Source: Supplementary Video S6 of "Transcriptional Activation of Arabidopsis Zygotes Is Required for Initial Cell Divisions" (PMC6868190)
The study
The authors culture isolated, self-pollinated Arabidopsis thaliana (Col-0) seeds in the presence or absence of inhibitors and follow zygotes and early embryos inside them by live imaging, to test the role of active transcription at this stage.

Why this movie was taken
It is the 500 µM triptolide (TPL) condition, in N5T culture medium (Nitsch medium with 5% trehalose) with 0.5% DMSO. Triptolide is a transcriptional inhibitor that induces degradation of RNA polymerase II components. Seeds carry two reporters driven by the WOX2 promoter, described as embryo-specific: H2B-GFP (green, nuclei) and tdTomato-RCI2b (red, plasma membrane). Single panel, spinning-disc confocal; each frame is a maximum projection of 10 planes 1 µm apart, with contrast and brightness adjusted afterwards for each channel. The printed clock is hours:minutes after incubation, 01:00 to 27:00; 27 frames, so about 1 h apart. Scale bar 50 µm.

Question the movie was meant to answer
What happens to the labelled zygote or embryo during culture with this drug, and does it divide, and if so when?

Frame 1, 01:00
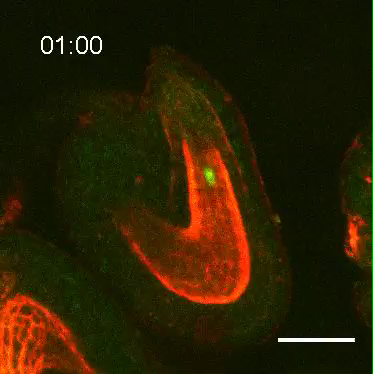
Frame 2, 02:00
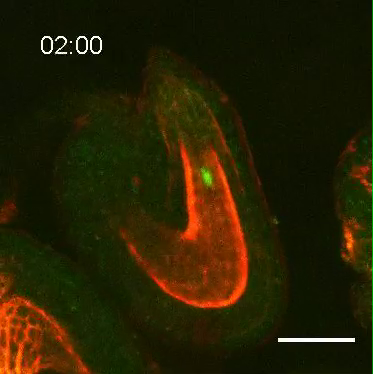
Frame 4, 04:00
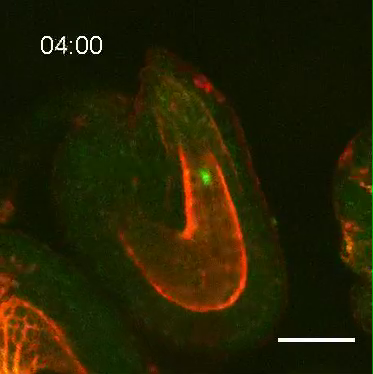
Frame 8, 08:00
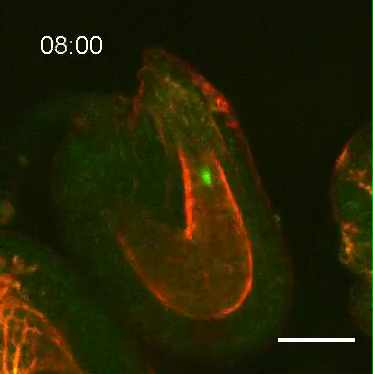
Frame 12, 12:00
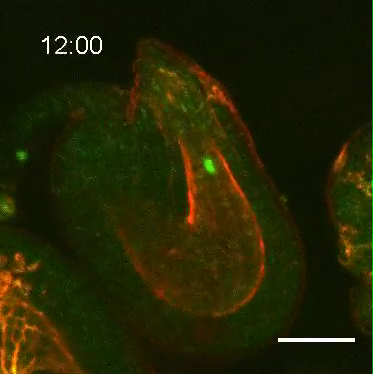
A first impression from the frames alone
Seed cavity keeps enlarging for about 20 h while the zygote stays at one nucleus. Seen: the sac widens progressively beside the inner bend while a single H2B-GFP nucleus persists with no daughter or mitotic figure. Known: endosperm turgor drives early seed growth. Inference: early expansion may run on stored RNA and protein, or endosperm and seed coat may be less exposed or less sensitive to triptolide than the zygote. Either way, early general seed death is unlikely. The movie cannot tell tissue-specific dependence on transcription from unequal drug entry.

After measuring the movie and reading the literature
Seed cavity swells while drugged zygote stays undivided
In a young Arabidopsis seed treated with a drug meant to block gene reading, the cavity more than doubled in outline area over about 20 hours while the fertilised egg kept a single nucleus, but one untreated seed grew more and nobody measured how well the drug worked.

The missing tests come first. No movie shows a killed seed, labelled endosperm nuclei, or polymerase II in a treated seed, so neither the cause of the swelling nor the drug's effect on each tissue is tested. What follows is about size and nuclear number only.

The observation holds. In this 500 uM triptolide seed the outer sac wall moves from 37.5 um to 58.9 um from the inner bend between 01:00 and 20:00, and the traced area rises 2.31-fold (2.20-2.45 with the anchor moved). Part of this is the bend tip retreating, but the right wall also moves out, and so does the seed's own edge, so focus alone is unlikely. One nucleus is found in 27 of 27 frames; the detector finds two and then three in the DMSO seed.

It repeats: the sac enlarges in all four other measurable movies. Beside an undivided zygote it enlarges in 3 of 3 arrested seeds (S6, S7, S9), two of them with nuclei judged by eye. S10 grows too, but its zygote divides.

The interpretation is only partly supported. Growth is not specific to the drug: the DMSO seed expands 3.30-fold at 2.12 um/h, the four inhibitor seeds 1.60- to 2.31-fold at 0.99-1.22 um/h. That suggests slowed rather than spared growth, but with one seed per condition and different starting sizes and arcs it proves neither. Growth also flattens, at about 16:00 in S9 and about 20:00 in S6, where the wall is faint.

The likeliest account is ordinary. Endosperm pressure is the proposed driver of early seed growth, and seeds enlarge in culture. Expansion can use materials already present, and the block is probably incomplete: 51 of 86 embryos arrested, and the authors discuss limited access. Passive swelling is not excluded. A cavity expanding and a cell dividing are different readouts, so they cannot rank two tissues by need for transcription.

The paper reports the arrest and survival, and states that effects on integument or endosperm cannot be excluded. Fig. 3d shows this seed at three times, visibly larger, without comment; the supplement does not measure the sac. A review describes limited zygote enlargement under transcription inhibition in tobacco, so growth on stored products is not a new idea.

What is left is a modest measurement in three arrested seeds. Area curves over many drugged, control and killed seeds, with polymerase II staining, would show whether it concerns transcription at all.

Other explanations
1. Passive osmotic swelling in medium (about 18%). For: no killed-seed control. Against: slow first six hours then a long steady rise, and more growth in the control than in drugged seeds. Not excluded; the deciding test cannot be run here.
2. Endosperm and seed coat truly need new transcription less than the zygote, or receive less drug (about 14%). For: growing sac beside one nucleus. Against: sac growth is lower in 4 of 4 inhibitor seeds than in the one DMSO seed, so these tissues may be affected too; expansion of one tissue and division of another cannot be ranked.
3. Tilt, drift or projection artefact (about 5%). For: only about 10 um of depth, the seed shifts, the wall fades, the hand-placed anchor moves. Against: the zygote nucleus stays in view, the seed edge moves out, and other seeds do the same. Full-depth stacks are not available.
4. Polymerase II lost only in the zygote (about 3%): not testable here.

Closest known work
Nearest opened: PMC9814827 (Creff 2023). Same: early seed growth attributed to endosperm pressure, seeds enlarging in culture. Differs: no transcription inhibitor, siliques from 3 DPA rather than isolated zygote-stage seeds.
PMC6868190 (source, opened): same seed, arrest and caveats; no sac measurement.
PMC4267172 (review, passages opened): says embryos reach the preglobular stage under polymerase II RNAi and tobacco zygotes show limited enlargement under transcription inhibition. Same idea of growth on stored products; about the zygote/embryo, not the sac.
PMC4807781 (zar1, passages opened): zygotes elongate but fail to divide, endosperm also defective; genetic, analogy only.
PMC5135394 (search abstract only): endosperm auxin drives seed coat development.
PMC6961419 (tried, search terms gave no match).
Pillot 2010 known only through PMC4267172.
Left as new: the sac-size curve in inhibitor-treated seeds.

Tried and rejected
- First trace of S7 jumped to the neighbouring seed, and late S9 frames to a bright patch (a check overlays); discarded and re-run on restricted arcs.
- S7 still jumps from 62.5 to 70.4 um between 17:00 and 18:00, so its rate is approximate.
- Late shrinkage in S6 (-0.37 um/h after 20:00) not taken as biology: the wall is too faint.
- S4 (flavopiridol) tried as a division-block control; the sac is out of the field.
- Sac growth as a drug-specific effect rejected: the DMSO seed grows too, and more.
- Intensity changes not used: channels were rescaled for display. The rise in detected nuclear area (20 to 196 px) is not read as nuclear growth for that reason.
- Endosperm nuclei cannot be counted: the reporter is embryo-specific.

